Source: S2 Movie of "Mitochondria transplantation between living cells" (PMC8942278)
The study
The authors use FluidFM, a hollow atomic force microscope cantilever with a tiny aperture at its tip, to enter single living cultured cells under force control and apply negative or positive pressure, while watching labelled organelles by spinning disk confocal microscopy.

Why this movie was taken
It is part of testing the probes on the endoplasmic reticulum (ER). A live COS7 (kidney cell line) cell stably expresses su9-BFP, a marker of the mitochondrial matrix, and Sec61-GFP, a marker of the ER. For ER experiments the methods give a pyramidal probe with a 0.5 µm² aperture, suction of about -20 mbar, and 37 °C. Three panels show the same field: left, mitochondria (grey); middle, ER (grey); right, merge with mitochondria red and ER cyan. The magenta arrowhead marks the probe site. The printed clock runs from 0.00 to 11.28 min over 95 frames, about 7 s apart if evenly spaced. When suction starts is not stated. Scale bar 5 µm.

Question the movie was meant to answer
What, if anything, happens to the ER and to the mitochondria, near the probe and further away, when local suction is applied inside a living cell?

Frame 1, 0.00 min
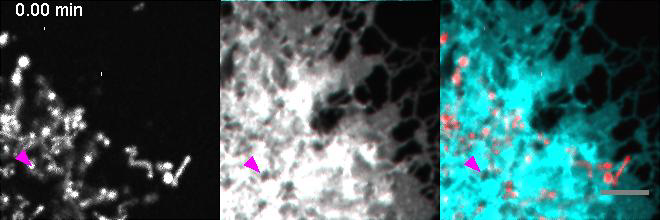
The ER of this COS7 cell is a single membrane network enclosing one lumen. In other cells it is shaped by curvature-forming proteins, extended along microtubules and joined by fusion at three-way junctions. Mitochondria are separate double-membrane organelles that move on the same tracks, divide and fuse, and are tethered to the ER at contact sites where calcium and lipids pass. Local suction therefore tests whether pulling on one part of a continuous membrane stays local or spreads through the network, and whether tethered mitochondria are dragged along, reshaped or left alone.

At this moment the ER looks intact. Sec61-GFP fills the cell interior as dense sheets or tightly packed tubules, and toward the thin periphery it opens into fine tubules forming polygons. The interior signal is near saturation, so subtle losses there could be missed. Small gaps in it probably hold other organelles, some of them mitochondria. The su9-BFP mitochondria cluster in the interior, mostly as short or round bodies, with a few elongated ones further out. They could be naturally fragmented or already stressed by probe entry; one frame cannot tell. The probe site lies within dense ER at the edge of the mitochondrial cluster: a few bodies lie beside it, but some 4–5 µm toward the cell centre are already nearly free of su9-BFP, which matters for reading any later clearing. No ER clearing or pulled strand yet shows that suction is acting.

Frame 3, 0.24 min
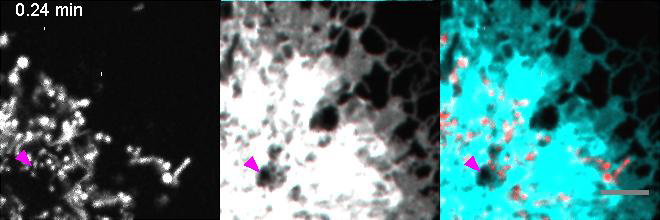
The ER is now giving way at the probe. Sec61-GFP breaks into small gaps just beyond the arrowhead by 0.12 min, and by 0.24 min these merge into a ragged clearing 2–3 µm across, whose centre keeps only about a tenth of the signal found a few micrometres away. The clearing is wider than the aperture, so ER membrane has probably been drawn into the tip or pulled aside by suction. The pyramid pressing down and displacing the ER is an alternative, since the onset of suction is unknown.

The loss is local so far. Peripheral tubules still form polygons and no strands straighten toward the probe, although an irregular gap about 7 µm away becomes rounder. The interior ER brightens, too fast for new membrane synthesis, and saturation could hide thinning there.

Mitochondria do not share this loss. Their outlines jump across the whole field between 0.00 and 0.12 min, and a distant bent mitochondrion straightens until its free end meets its neighbour. The peripheral ER shows no matching jump, so a change in the plane or timing of su9-BFP imaging is likelier than drag by the tip. From 0.12 to 0.24 min, once the clearing opens, short bodies stay beside it and none streams toward the tip.

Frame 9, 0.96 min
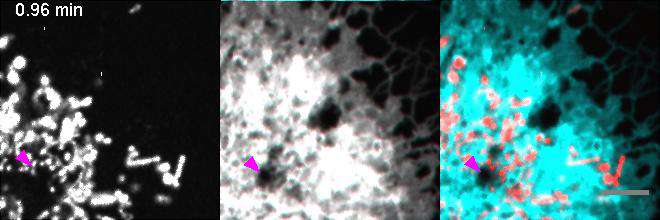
The ER defect settles after a little more growth. The clearing beside the probe widens from about 2.3 to nearly 3 µm and darkens slightly by about 0.60 min, then holds its size through brighter and dimmer Sec61-GFP frames. Either the pull and the network's resistance have come into balance, or the tip is simply keeping membrane out. Further out, peripheral tubules slide and redraw their polygons over tens of seconds, showing that the ER there is still mobile. Such remodelling is normal in untouched cells, and no strands align toward the probe.

Mitochondria largely keep their places, including the short bodies a few micrometres from the tip and the distant rods, though their outlines shift by roughly 0.1 µm every 7 s. All of them brighten about 1.6-fold between 0.60 and 0.72 min, too abruptly for protein import and without becoming sharper. A change in su9-BFP exposure or gain is therefore likely, and the apparent thickening is not evidence of swelling.

Interior ER brightness rises and falls between frames, so the brightening I noted earlier was probably not a response to the probe.

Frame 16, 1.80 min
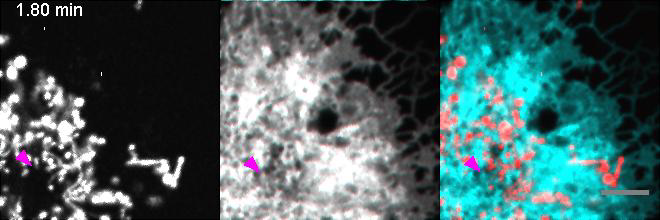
The ER abruptly starts to refill its defect at the probe. The dark gap persists until 1.56 min, shrinking only slightly, and then shallows within one 7 s step at 1.68 min. By 1.80 min it is a mottled patch of Sec61-GFP with small holes, whose darkest point has risen from about a sixth to nearly half of the surrounding signal. It fills in a bright frame and stays filled in a dimmer one, so overall flicker does not explain it. Neighbouring ER has probably slid back in, as a mobile network would if the pull eased or the tip shifted.

Mitochondria change behaviour almost together with the refill. From 1.80 min they nearly stop jostling across the whole field: their typical movement drops from about 0.09 to 0.04 µm per 7 s with no rise in image noise, while peripheral ER keeps redrawing its polygons. A change in probe contact could do both. Calcium arrests mitochondrial transport through Miro in neurons (PMC4211407), so a calcium rise is another guess, but nothing here reports calcium.

Before that, mitochondria beside the probe show no stream toward it. One distant rod realigns and meets its neighbour end to end again at 1.56 min; without matrix mixing to follow, this cannot be called fusion.

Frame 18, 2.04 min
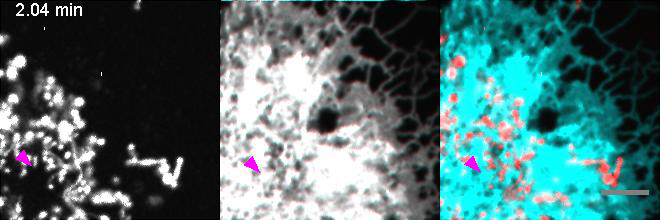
The ER goes on refilling at the probe. Sec61-GFP brightens across the whole interior by 1.92 min, but membrane at the arrowhead gains far more than ER a few micrometres away: by 2.04 min the centre of the former clearing is nearly as bright as its surroundings. Saturation of the surrounding ER exaggerates how complete this is, and a cluster of small holes remains beside the tip. Inflow through a connected network would repair the gap this way once pull or pressure eased.

In the periphery, by 2.04 min a sheet edge has drawn into oblique strands, and a tubule now spans the gap to the rounded sheet below. Motor-driven extension and sheet-to-tubule conversion could do this in an untouched cell. Tension from the probe cannot be excluded, but the strands do not form a converging set.

Mitochondria stay unusually still, including those near the tip and the distant end-to-end rods, and their su9-BFP brightness is steady. That makes a focus or cell-height change less likely than a change in GFP excitation or detection as the cause of the overall brightening.

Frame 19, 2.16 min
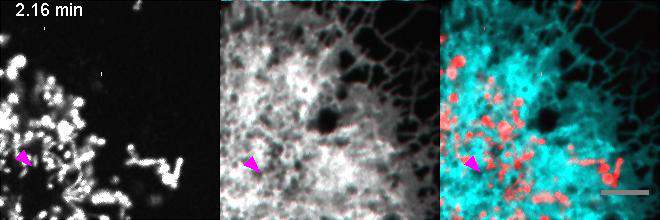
The ER holds its structure over these 7 s, with no new membrane loss at the probe. Sec61-GFP dims across the interior and, more weakly, the peripheral sheet, yet the holes beside the tip and the large rounded gap further out keep their places. Membrane drawn into the tip should deplete the ER nearby first, so this drop is probably a change in GFP excitation or detection. The su9-BFP mitochondria keep their outlines and brightness, which again argues against a focus shift.

With less saturation, the interior ER shows its texture: a finely perforated mesh or stacked sheets rather than one solid mass. Similar small gaps lie well away from the probe, some probably occupied by mitochondria, so not every hole near the tip need be suction damage.

Peripheral tubules redraw their junctions only slightly and do not straighten toward the probe. Mitochondria near the tip and the distant end-to-end rods stay put, with no sign of drag.

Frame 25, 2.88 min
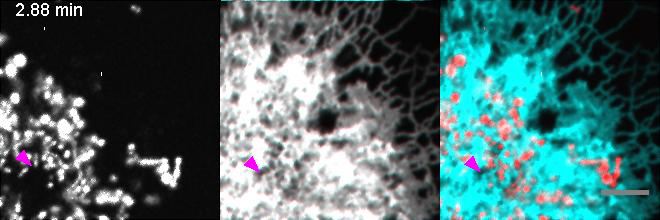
The ER near the probe largely holds, while the periphery does the remodelling. The cluster of small holes beside the tip keeps roughly the same arrangement through 2.88 min, but a faint notch begins to darken right at the arrowhead from about 2.5 min. If suction is acting here, it is removing ER membrane slowly, or the tip is only starting to exclude it again. The abrupt Sec61-GFP brightening at 2.88 min repeats the earlier flicker, and its saturation could hide modest thinning.

Further out, the edge of the upper sheet opens progressively from about 2.4 min. The small web at its tubule junction thins, strands separate into oblique, nearly parallel tubules, and the gap above the neighbouring rounded sheet widens. Sheet-to-tubule conversion, with junctions sliding along microtubules, probably explains this gradual change, though tension from the probe remains possible.

Mitochondria near the tip remain in place and still move little. One elongated body below the cluster becomes lumpier, which could be local constriction or a slight tilt out of focus; it has not visibly divided. The distant end-to-end rods hardly change.

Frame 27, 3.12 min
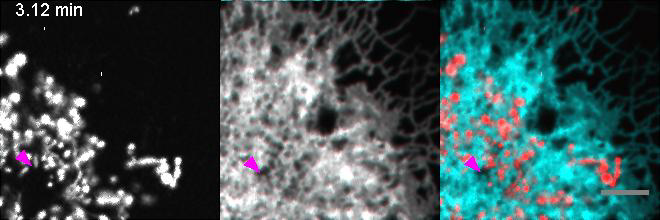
The ER is losing signal again right at the probe. A small notch at the arrowhead, faint at 2.76–2.88 min, falls to about a third of the surrounding Sec61-GFP by 3.12 min, while the familiar holes beside it stay put. Overall Sec61-GFP dims in two steps across the interior and also in the peripheral tubules, with su9-BFP steady, so most of the general fall is the usual GFP excitation or detection flicker. The notch deepens beyond it, however, when frames of similar brightness are compared. Renewed suction or the tip pressing further in would both give a loss this small and this local, and no clear wider halo of thinned ER surrounds it yet.

At the periphery, the small membrane web at the tubule junction thins further by 3.12 min, continuing the sheet-to-tubule remodelling, and the tubules do not align toward the probe.

Mitochondria near the tip stay in place. The lumpy body below them remains undivided, and one distant rod bows slightly, well within normal flexing.

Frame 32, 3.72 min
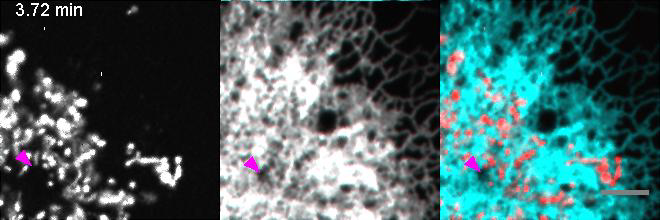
The ER beside the probe now shows slow local thinning. From about 3.36 to 3.60 min the notch at the arrowhead broadens slightly, and the holes beyond it line up into an oblique, slit-like series beside a strand of membrane. When Sec61-GFP flares everywhere at 3.72 min, this patch stays grey while much of the surrounding ER saturates. That weakly qualifies my earlier finding of no thinned halo. Balanced suction or exclusion by the tip could explain it, but so could naturally thinner ER.

Further out, the sheet beside the large rounded gap becomes more perforated and its edge more tubular. This fits continuing sheet-to-tubule remodelling, since the tubules still do not converge on the probe. A small gap also opens in the lower ER, close to an elongated mitochondrion that may occupy it.

Mitochondria change outline only gradually, with no shared jump, so a focus shift does not account for these ER changes. They do not stream toward the tip, and the distant rods stay in place.

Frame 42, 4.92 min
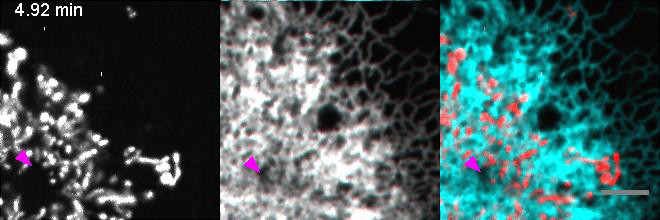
The ER near the probe stays thin while the peripheral sheet keeps converting to tubules. The patch beside the arrowhead remains grey through the Sec61-GFP flares at 4.32 and 4.56 min, when ER on either side saturates, which strengthens the case for a real local deficit. By 4.92 min it looks broader and darker; mitochondrial sharpness does not change then, so the overall GFP dimming explains more of that step than focus. Balanced suction and exclusion by the tip remain possible causes.

Beyond the rounded gap, sheet membrane opens progressively into small polygons from about 4.08 min, during both bright and dim frames, so flicker does not explain it. Curvature-forming proteins and microtubule-based pulling probably drive this. Tension from the probe could contribute, but the tubules still do not align with it.

Mitochondria are not drawn to the tip; instead, su9-BFP within about 1 µm of it falls by roughly a fifth while the field as a whole stays steady. Bodies or blurred signal are leaving that spot, or being pushed out of the plane, rather than gathering there. A lone mitochondrion far out pivots and then curls, so organelle movement continues there.

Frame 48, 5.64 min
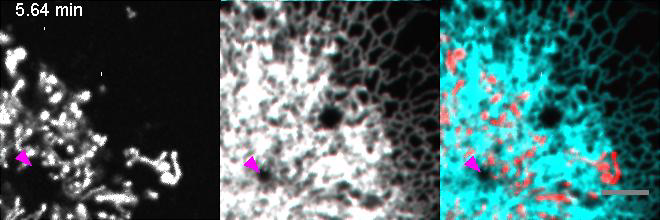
The ER is now losing signal right at the probe, where the notch becomes a compact hole. It darkens and widens from about 5.0 min, and by 5.64 min it is roughly 1–1.5 µm across, with its darkest point near a sixth of the surrounding Sec61-GFP; it stays dark through the flares at 5.28 and 5.64 min. Mitochondria keep their sharpness meanwhile, so focus does not explain it. A deficit centred on the tip is what suction into the aperture would give, although deeper indentation by the pyramid would look similar. A collar of ER about 1 µm around the hole keeps the reduced brightness seen at 4.92 min, roughly 60% of that further out, so the broader thinning was not just flicker.

Further out, sheet membrane beside the large rounded gap keeps opening into loops and polygons, and no strands straighten toward the tip.

Mitochondria do not stream in. A small round body that lay apart on the mitochondria-poor side of the tip drifts to the edge of the main cluster without coming closer to the hole. The lone curled mitochondrion far out barely changes.

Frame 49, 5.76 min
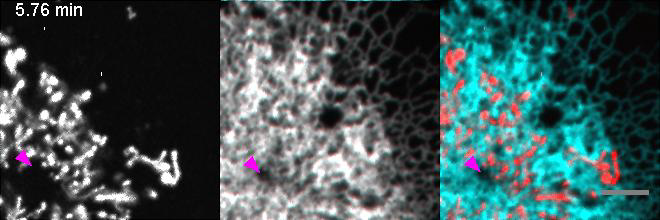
The ER keeps its compact hole at the probe over these 7 s without enlarging it, and the hole becomes slightly shallower. Its rim looks softer because Sec61-GFP dims across the whole interior and the surrounding membrane falls to grey, yet its centre does not dim with the rest. The familiar small holes beyond the tip and the large rounded gap keep their places, so the general drop is the recurring GFP flicker rather than ER draining into the aperture.

With less saturation, the ER around the tip resolves as a mesh of strands around small gaps. It is dimmer than the sheet further out near the distant mitochondria, which could mean modest local depletion. Much of the upper interior is equally grey, though, so ordinary differences in ER density explain it as well. A balanced pull or exclusion by the tip would both maintain the hole, and no strands straighten toward it.

Mitochondria shift their outlines more than in the neighbouring intervals but do not become sharper, so this is more likely organelle or tip movement than refocusing. None moves toward the tip, and the lone curled one far out keeps its shape.

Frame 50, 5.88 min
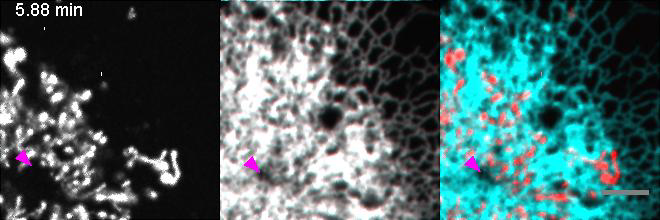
The ER is partly refilling its compact hole at the probe. Sec61-GFP flares across the interior within 7 s, too fast and too widespread for new membrane, so this is the recurring flicker. At this brightness, however, the hole is narrower and its centre lighter than in the similarly bright frame at 5.64 min: about a quarter of the surrounding signal instead of a sixth. ER inflow briefly outpacing the loss, or a small lift or shift of the tip, would do this.

The flare is uneven: upper interior ER that was as grey as the tip region at 5.76 min now nearly saturates, while a patch extending roughly 2 µm beyond the hole stays grey. That weakens my last suggestion that ordinary density differences explain the dimness there. Mitochondria probably fill some of the small gaps in the patch. The peripheral tubules keep their polygons without straightening toward the hole.

Mitochondria soften very slightly, so a small focus change could contribute to the lighter hole. A little su9-BFP also returns beside it. None streams toward the tip.

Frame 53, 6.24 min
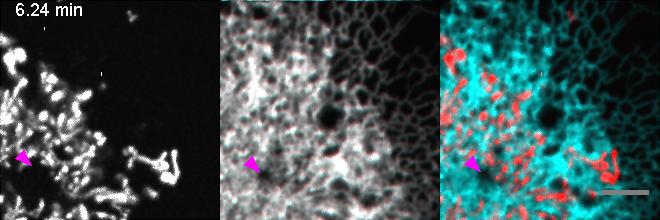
The ER is maintaining its defect at the probe rather than losing clearly more membrane. The compact hole changes little relative to its surroundings, and its darker centre by 6.24 min comes as Sec61-GFP falls across the interior in two steps, at 6.12 and 6.24 min. Distant ER dims too, while su9-BFP does not fall with it, so the GFP flicker is again likelier than drainage through the aperture. The patch beyond the hole stays greyer than the sheet near the distant mitochondria in both bright and dim frames, supporting a persistent local deficit. A balanced pull or indentation by the tip could sustain it.

The large rounded gap and peripheral polygons largely persist, without tubules straightening toward the probe.

Mitochondria near the tip stay in place, with no shared change of outline or sharpness that would point to refocusing. The lone mitochondrion far out refolds into a more angular, triangular shape, probably by ordinary flexing or motor-driven pulling, while the larger one nearer the cluster keeps its bent arm.

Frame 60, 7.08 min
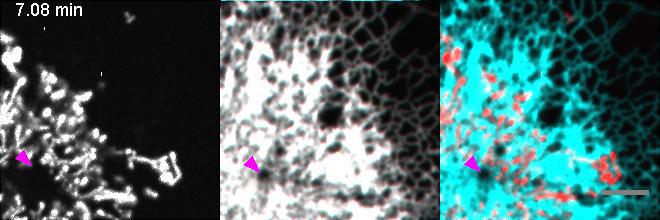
The ER keeps its hole at the probe, and a larger change develops in the sheet further out. Between about 6.48 and 6.72 min, separate gaps below the bright sheet become long slits between near-parallel strands, and by 7.08 min a thin band reaches several micrometres back toward the tip. This is the first ER pattern roughly aligned with the probe, so pulling through the network is possible. However, elongated mitochondria already lie along part of the band, so the ER could equally be rearranging around them or along shared microtubules.

When Sec61-GFP flares at 7.08 min, the patch around the tip again stays grey, supporting a persistent deficit. A small hole within it is more distinct and lacks obvious su9-BFP, so a mitochondrion probably does not explain that one.

Mitochondria do not stream toward the tip. The distant one straightens its arm and refolds into a more box-like loop, probably by normal motility; slight outline changes in the interior could be focus.

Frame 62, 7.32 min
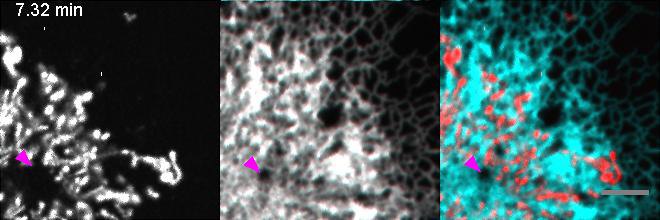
The ER keeps its compact hole at the probe without clearly enlarging it. Sec61-GFP falls in two steps, strongly by 7.32 min, in the distant tubules as well as the interior, while su9-BFP holds steady, so this is mostly the recurring flicker. With less saturation, the ER around and below the tip is greyer than the outer sheet and parts of the upper interior. This fits a shallow deficit wider than the hole, but natural density differences could also produce it.

Further out, a gap at the edge of the bright sheet lengthens stepwise into an oblique slit flanked by a thin strand. It points loosely toward the probe, though ordinary sheet-to-tubule remodelling explains it equally well, and the peripheral polygons are not stretched.

Mitochondria near the tip stay put. A faint, thin su9-BFP strand now links the distant mitochondrion to the interior cluster. It could be a stretched tubule or one coming into focus, and neither fusion nor drag by the probe is shown. The distant loop narrows slightly.

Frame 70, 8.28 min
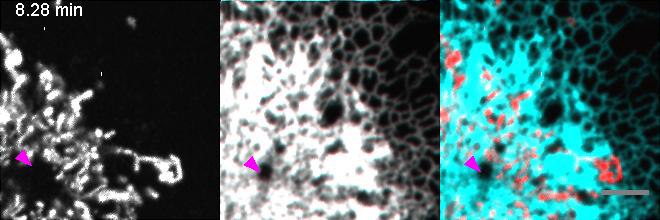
The ER deficit at the probe deepens clearly over this minute. From about 7.8 to 8.28 min the compact hole darkens from roughly a fifth to an eighth of the surrounding Sec61-GFP, widens from about 1.1 to 1.6 µm, and its centre shifts about half a micrometre toward the mitochondrial cluster. It stays dark when GFP flares at 8.28 min, so flicker does not explain it. The flare also leaves a short grey extension toward the next small gap, while ER a few micrometres away saturates, so the loss still looks local.

Mitochondrial signal retreats at the same time: su9-BFP within about 1 µm of the tip falls by nearly half, although it is steady 2–3 µm away. Loss of both labels from one spot suits a pyramid settling deeper and displacing cytoplasm, but suction outpacing inflow could also do it. No mitochondrion visibly enters the tip.

Further out, the oblique slit that pointed loosely toward the tip shortens as sheet membrane fills in around it, so it was probably ordinary remodelling rather than sustained tension. A strand now separates the large rounded gap from a smaller one above it, and the peripheral polygons remain unstretched. The thin su9-BFP link to the distant loop persists and becomes clearer, favouring a real tubule over a passing overlap, and the loop folds more compactly.

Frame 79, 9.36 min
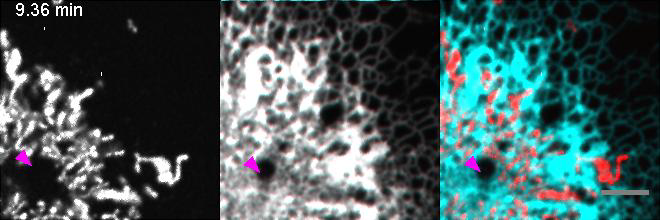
The ER is losing more signal at the probe, and the hole there becomes rounder and darker. From 8.40 to 8.88 min it grows from about 1.6 to nearly 2 µm across, then stays dark through the bright Sec61-GFP frames at 9.00 and 9.12 min, so flicker does not explain it. Inside it su9-BFP also falls almost to the level outside the cell, including the blurred out-of-plane signal. A smooth, round space empty of both labels suits a pyramid pressed deeper, though suction outpacing ER inflow remains possible. The wider dimming at 9.36 min is mostly the recurring flicker. The network around the hole stays joined up, and peripheral polygons are not stretched toward it.

Mitochondria are still not drawn to the tip. The distant loop opens by 8.64 min and swings one arm outward, probably by motor-driven pulling or release of a bent tubule. Its su9-BFP link to the interior cluster breaks between 8.64 and 8.76 min. A gap of nearly 1 µm opens in one 7 s step, and both ends remain bright and blunt, one of them near the cluster. That favours division or rupture with recoil over loss of focus; without an outer-membrane marker, outer-membrane scission is not proven. Its distance from the probe makes direct suction an unlikely cause.

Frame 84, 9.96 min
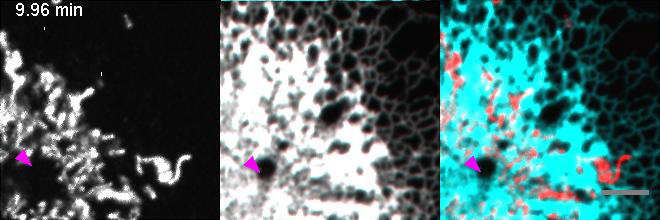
The ER is holding its defect at the probe in a near-steady state. After the earlier growth, the hole stays round and just under 2 µm across through the gradual Sec61-GFP brightening and the abrupt flare at 9.96 min, so membrane is truly absent or displaced there. Suction balanced by the network's resistance or by ER inflow would do this, as would a pyramid that has stopped settling. The flare saturates ER almost up to part of the rim, but leaves a grey patch on the side toward the outer sheet and a short, dim tail on another side. The surrounding deficit is therefore shallow and uneven, not a spreading drainage.

Further out, the large rounded gap becomes oblique as ER along its edge rearranges, probably by ordinary remodelling; peripheral polygons remain unstretched.

Mitochondria are not drawn in. The hole lies in a zone with almost no su9-BFP, so few are within immediate reach, which limits what their stability says about suction. The distant mitochondrion only flexes its arm.

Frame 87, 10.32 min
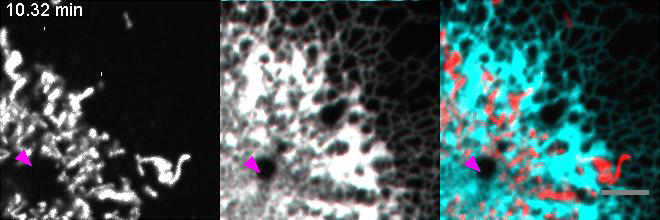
The ER is holding its defect at the probe, with no further loss clearly shown. The hole stays round and just under 2 µm across while Sec61-GFP dims at 10.08 min, partly recovers at 10.20 min and dims again by 10.32 min. That dip and rebound, with su9-BFP nearly steady, fits the recurring flicker rather than ER draining into the aperture. Suction balanced by ER inflow, or a pyramid resting in place, would both keep the hole constant.

The dimmer frames show grey, finely meshed ER for several micrometres around the hole, while the outer sheet and parts of the upper interior remain near saturation. A shallow deficit could extend this far, but saturation hides how much the brighter ER dimmed, and natural density differences or mitochondria filling gaps remain possible. The short tail persists without lengthening.

The oblique gap and peripheral polygons change little, and no tubules straighten toward the tip. Mitochondria bordering the cleared zone keep their positions, and the distant one keeps its bent arm, so neither shows drag.

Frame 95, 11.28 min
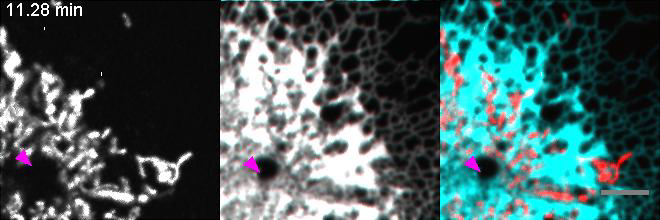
The ER loses slightly more signal at the probe as the movie ends. The hole widens from about 2.1 to 2.2 µm, mostly by 10.92 min, and stays dark while surrounding Sec61-GFP brightens, so flicker does not explain it. Suction still slightly outpacing ER inflow would do this, as would slow settling of the pyramid. The short tail partly fills by 11.28 min, so nearby ER remains mobile. Further out, gaps and polygons redraw without stretching toward the tip.

Mitochondria still do not stream in, and the hole stays almost empty of su9-BFP. Interior mitochondria remain tubular without becoming sharper. The distant one straightens its arm, and the gap where its link broke stays open. A new thin su9-BFP tubule grows instead from the end of an elongated interior mitochondrion, advancing about 1.5 µm between 10.92 and 11.28 min until its tip lies just under the distant one. Motor-driven extension would look like this, and it runs away from the probe; whether the two mitochondria join is not shown.

Overall, the movie shows a local ER defect within a connected network and no visible mitochondrial drag. It cannot separate suction from indentation.

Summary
The ER is one continuous membrane network, kept mobile in other cells by microtubule motors, curvature-forming proteins and junction fusion. Mitochondria are separate organelles tethered to it. Here the ER developed a local defect at the probe twice. A ragged clearing appeared by 0.24 min, reached nearly 3 µm, held until 1.56 min, then refilled abruptly from 1.68 min and largely closed by 2.04 min. A notch reopened from about 2.5–3.1 min, became a compact hole by 5.64 min, shallowed slightly by 5.88 min, deepened and rounded from about 7.8 min, and ended just over 2 µm wide. Connected ER remained around it, so inflow or network resistance probably limited the loss. Meanwhile peripheral sheets became a dense tubular lattice, largely by 5.64 min. Sec61-GFP flickered throughout, so only changes that survived the flicker count.

Mitochondria never visibly streamed to the tip. From 1.80 min, just after the refill began, their jostling across the field roughly halved, recovering by about 5 min. su9-BFP close to the tip later declined, mostly between 7.3 and 9.4 min, and in the late hole both labels fell nearly to background.

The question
The movie answers partly. Near the probe, the ER loses signal, and the loss is reversible at least once: compare 0.96, 2.04, 5.64 and 11.28 min. The hole is local, with a collar of dimmer ER about 1–2 µm around it. Greyer ER further out may only reflect natural density. Distant ER remodels without tubules being pulled straight. Mitochondria show no drag or beading toward the tip. This contrasts with two companion movies of mitochondrial extraction, where mitochondria near the tip break into bright beads, in one of them along strands stretched to it. The one clear break, in a distant link between 8.64 and 8.76 min, is far from the probe. Suction is a plausible cause of both ER defects, but its onset is unmarked, ER inside the cantilever is not shown, and there is no no-suction control. The first defect was ragged with mitochondria beside it; the late one is smooth and empties of both labels. That makes indentation by the pyramid a serious alternative, especially for the late hole.

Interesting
1. The ER refill at 1.68 min and the sudden mitochondrial stillness at 1.80 min nearly coincide. A change in probe contact could cause both. Calcium arrests mitochondrial transport through Miro in neurons (PMC4211407), so calcium entry is another guess. I am fairly confident of the timing, not the cause. Test with a calcium sensor and a recorded force and pressure trace.

2. Mitochondria change from mostly round bodies early on to more tubular forms (5.64–11.28 min), without sharpening that would indicate refocusing. This could be recovery by fusion after stress from probe entry. Confidence is moderate. su9-BFP at 0.00 min differs abruptly from all later frames, so comparisons should start at 0.12 min. Test with z-stacks and photoactivated matrix dye to detect mixing.

3. Peripheral ER sheets become a finer polygonal lattice. In a wider view of the same cell this is clearest on the probe's side, where the sheets lay at the start; the opposite rim was already perforated. Membrane tension, calcium entry or normal remodelling could drive this. Test by comparing untouched cells, inserted probes without suction and suction.

4. The mitochondria-poor zone is about 5 µm across at the end, but most of it, on the side toward the cell centre, was empty from the start. Only its edge next to the cluster retreated, by roughly 1–1.5 µm, as the hole deepened. The tip may displace mitochondria or push them out of focus. Confidence in the retreat is good, in any mechanism low. Test with volumetric tracking during suction steps and release.

